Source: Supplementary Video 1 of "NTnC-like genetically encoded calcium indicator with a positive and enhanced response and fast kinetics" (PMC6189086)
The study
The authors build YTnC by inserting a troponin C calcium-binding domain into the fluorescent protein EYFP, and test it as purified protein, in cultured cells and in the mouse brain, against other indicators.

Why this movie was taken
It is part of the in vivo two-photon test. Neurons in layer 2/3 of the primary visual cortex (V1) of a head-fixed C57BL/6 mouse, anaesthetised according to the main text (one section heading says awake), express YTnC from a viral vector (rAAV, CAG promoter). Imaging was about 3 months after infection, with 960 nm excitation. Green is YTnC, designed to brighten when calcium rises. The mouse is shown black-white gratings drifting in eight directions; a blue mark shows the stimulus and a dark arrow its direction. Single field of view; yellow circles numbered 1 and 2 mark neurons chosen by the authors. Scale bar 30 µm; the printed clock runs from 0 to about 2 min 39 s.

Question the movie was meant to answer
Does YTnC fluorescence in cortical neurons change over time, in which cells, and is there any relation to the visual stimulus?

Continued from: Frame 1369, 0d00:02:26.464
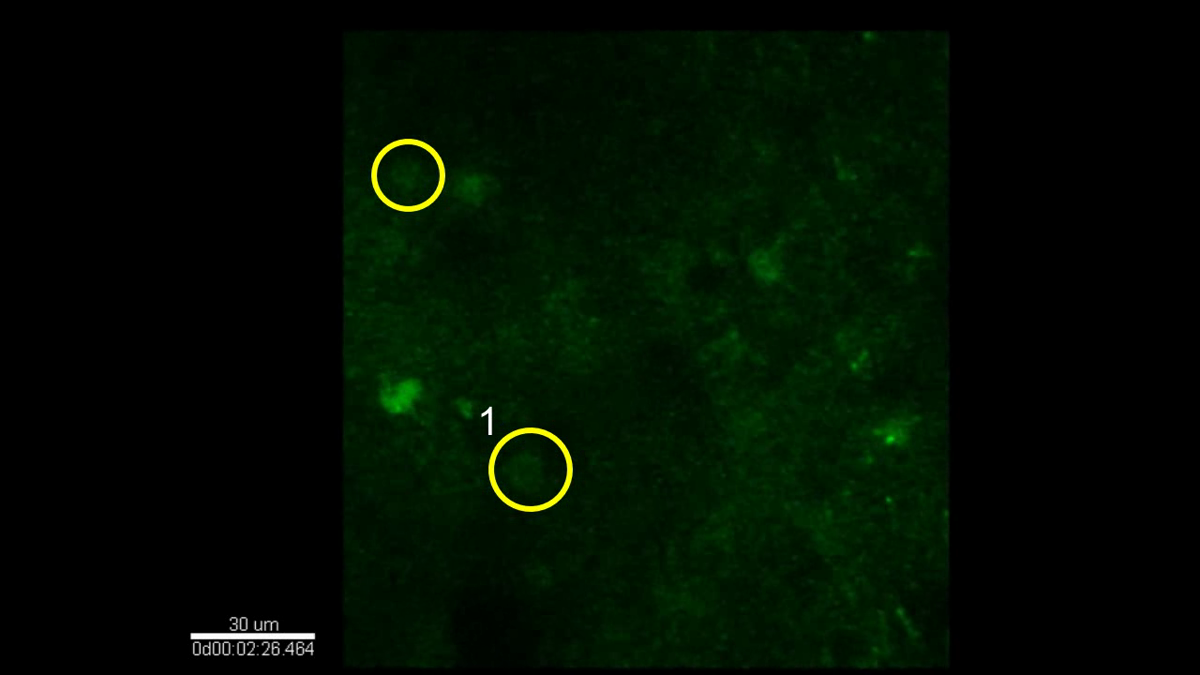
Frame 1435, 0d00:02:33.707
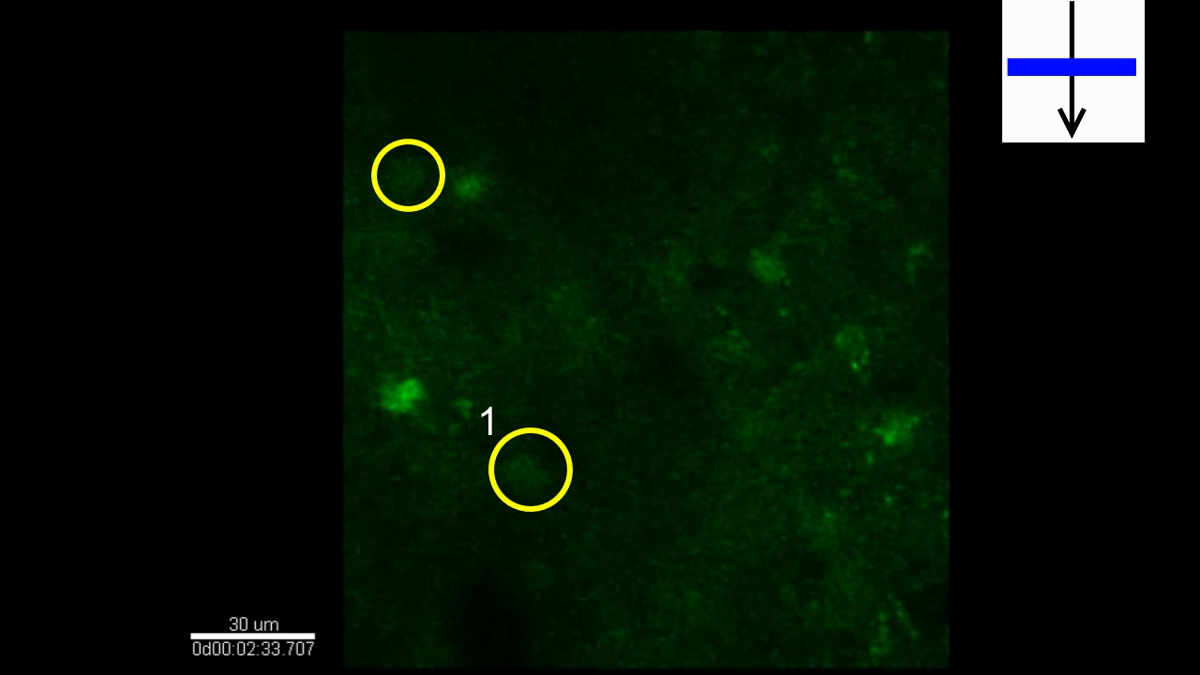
The downward grating, the last of the eight directions, begins with a shared rise in the tissue rather than a response confined to one cell. Neuropil brightens by about a sixth over 149.7-150.5 s, as the mark appears, and the ringed neuron, the bright right-edge cell, a soma nearer neuron 1 and the neighbour of neuron 2 all brighten with it. The ringed cell is only a faint arc beside the bright punctum at 148.9 s and is distinct around a darker nucleus from 151.3 to 152.1 s. Similar onset-linked rises came with several earlier gratings. Visually driven input reaching dendrites, axons and weakly tuned cells together would explain this, with calcium admitted across many processes. A depth shift triggered at onset, for example by a change in breathing or posture, could also do it; the punctum and neurites nearby come and go on their own schedules.

A round soma just below neuron 1 and a patch below neuron 2 appear faintly around grating onset and fade by 152.1 s, through brief activity or that same movement. Neurons 1 and 2 show no clear transient during about 4 s of this direction; neuron 1's faint outline is too weak to count.

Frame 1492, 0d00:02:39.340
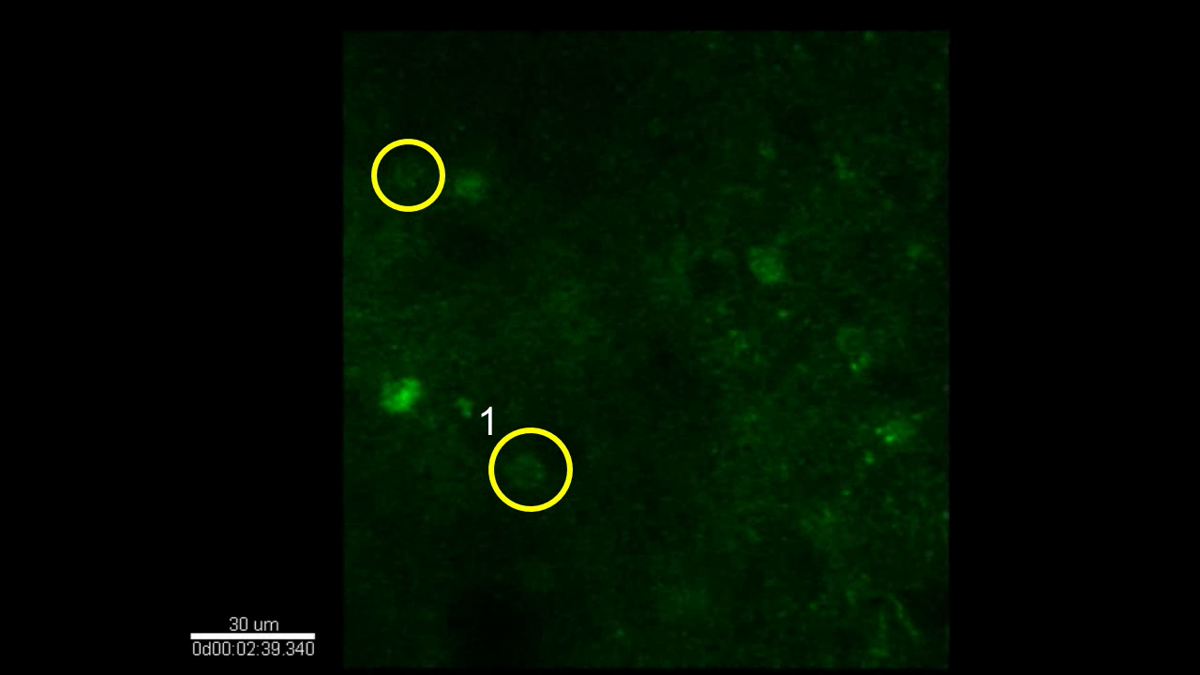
The ringed neuron keeps its cytoplasmic outline, with small fluctuations, through most of the downward grating, then weakens in the last image, at 159.3 s. The mark disappears only at the very end of that image, so the movie stops before it can show any offset response or decay. The bright right-edge neuron has also dimmed, while the lower-right neurite sharpens and puncta emerge near the ringed cell, so the optical plane has probably shifted. I still cannot call this a visual response.

Neurons 1 and 2 show no clear transient to this last direction. The brightest soma now stands only about half as far above neuropil as at the start, while neuropil and the small cell beside it have hardly changed, so uniform bleaching is unlikely; falling calcium, cell change or a lasting depth change could explain it.

Across the movie, YTnC brightness rises and falls in individual neurons. Neuron 1's repeated bursts through the up-and-left grating are the strongest candidate for visual drive; neuron 2's prompt rise to leftward motion and late rise to rightward motion are weaker ones. The neuron to the right of and below neuron 1 does the opposite, brightening only around intervals without a grating. With each direction shown once, tuning remains unproven.

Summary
Layer 2/3 neurons of mouse V1 admit calcium when they spike. Calcium binding to YTnC's troponin C domain brightens its fluorescent part, and pumps and exchangers then clear the calcium. The movie shows only YTnC brightness, so spiking is inferred. One image is acquired about every 0.8 s; each grating lasts about 10 s, with about 10 s between gratings.

Neurons 1 and 2 stayed near rest for most of the movie. Neuron 1 rose at 109.4 s, in the image over which the up-and-left grating was marked, reached about five times its resting signal above neuropil by 110.2 s, swung between repeated peaks, and fell to near baseline by 122.3 s, after the mark went at about 120 s. Neuron 2 rose late in the rightward grating (peak 37.0 s) and again within about a second of the leftward grating (131.2 s), declining slowly. The unmarked neuron to the right of and below neuron 1 was active only around intervals without a grating (0, 22, 48, 68, 83, 101, 121 and 141 s). A right-edge neuron flared twice in the rightward grating (30.6 and 33.8 s) but also at 43.5 and 65.2 s. Neuropil brightened briefly at the onset of most gratings. The tissue also shifted, making cells such as the ringed neuron appear and vanish with neurites and puncta, so many smaller changes cannot be assigned to calcium.

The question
The movie answers this largely, but not for tuning. YTnC fluorescence does change over time in individual neurons: neuron 2 stands out at 37.0 s but not at 0 or 83.7 s, and neuron 1 is bright from 110.2 to 117.5 s but nearly lost by 120.7 s, while neighbours change much less.

A relation to the stimulus is visible. Neuron 1's signal starts and ends with the up-and-left grating to within about a second or two. Neuron 2 rises promptly with leftward motion, though its rightward rise comes about 7 s after onset. The neuron to the right of and below neuron 1 is near neuropil level from about 2 s into every grating and brightens in every blank interval. Other flares, such as those below neuron 2 (22 and 129 s), occur with no grating. With one presentation per direction and some tissue movement, direction or orientation tuning is suggestive only.

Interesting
1. The neuron to the right of and below neuron 1 seems to be suppressed by gratings of every direction, rather than giving a fixed offset response: its peaks come from about 1 to 9 s after offset. VIP interneurons in mouse V1 are reported to fall below baseline during high-contrast full-field gratings (PMC7591255), but the CAG promoter does not identify cell type here. Moderate confidence in the pattern, low on the cell type. Repeated trials with varied contrast and blank duration, plus a cell-type marker, would test this.

2. Neuropil brightened by about a tenth to a sixth at the onset of at least five of the eight gratings, then settled within seconds. Neuropil responses to gratings are known in mouse V1 (PMC5519560), but movement at onset could mimic them. Moderate confidence in the timing, low on the cause; a second, calcium-insensitive fluorophore would separate these.

3. Neuron 2's two transients came during opposite directions sharing one orientation, whereas neuron 1 showed no clear transient to the direction opposite its own. Neighbouring cells could differ in orientation versus direction selectivity. Low confidence; randomised repeats and tuning curves would test it.

4. The brightest soma stayed the brightest but lost about half of its signal above neuropil, with dips that probably reflect movement, while neuropil held steady. It may overexpress YTnC, hold raised calcium that slowly falls, be unhealthy, or drift out of focus. Low confidence on the cause; repeat imaging over weeks, nuclear YTnC filling, health markers and an independent calcium measurement could separate these.

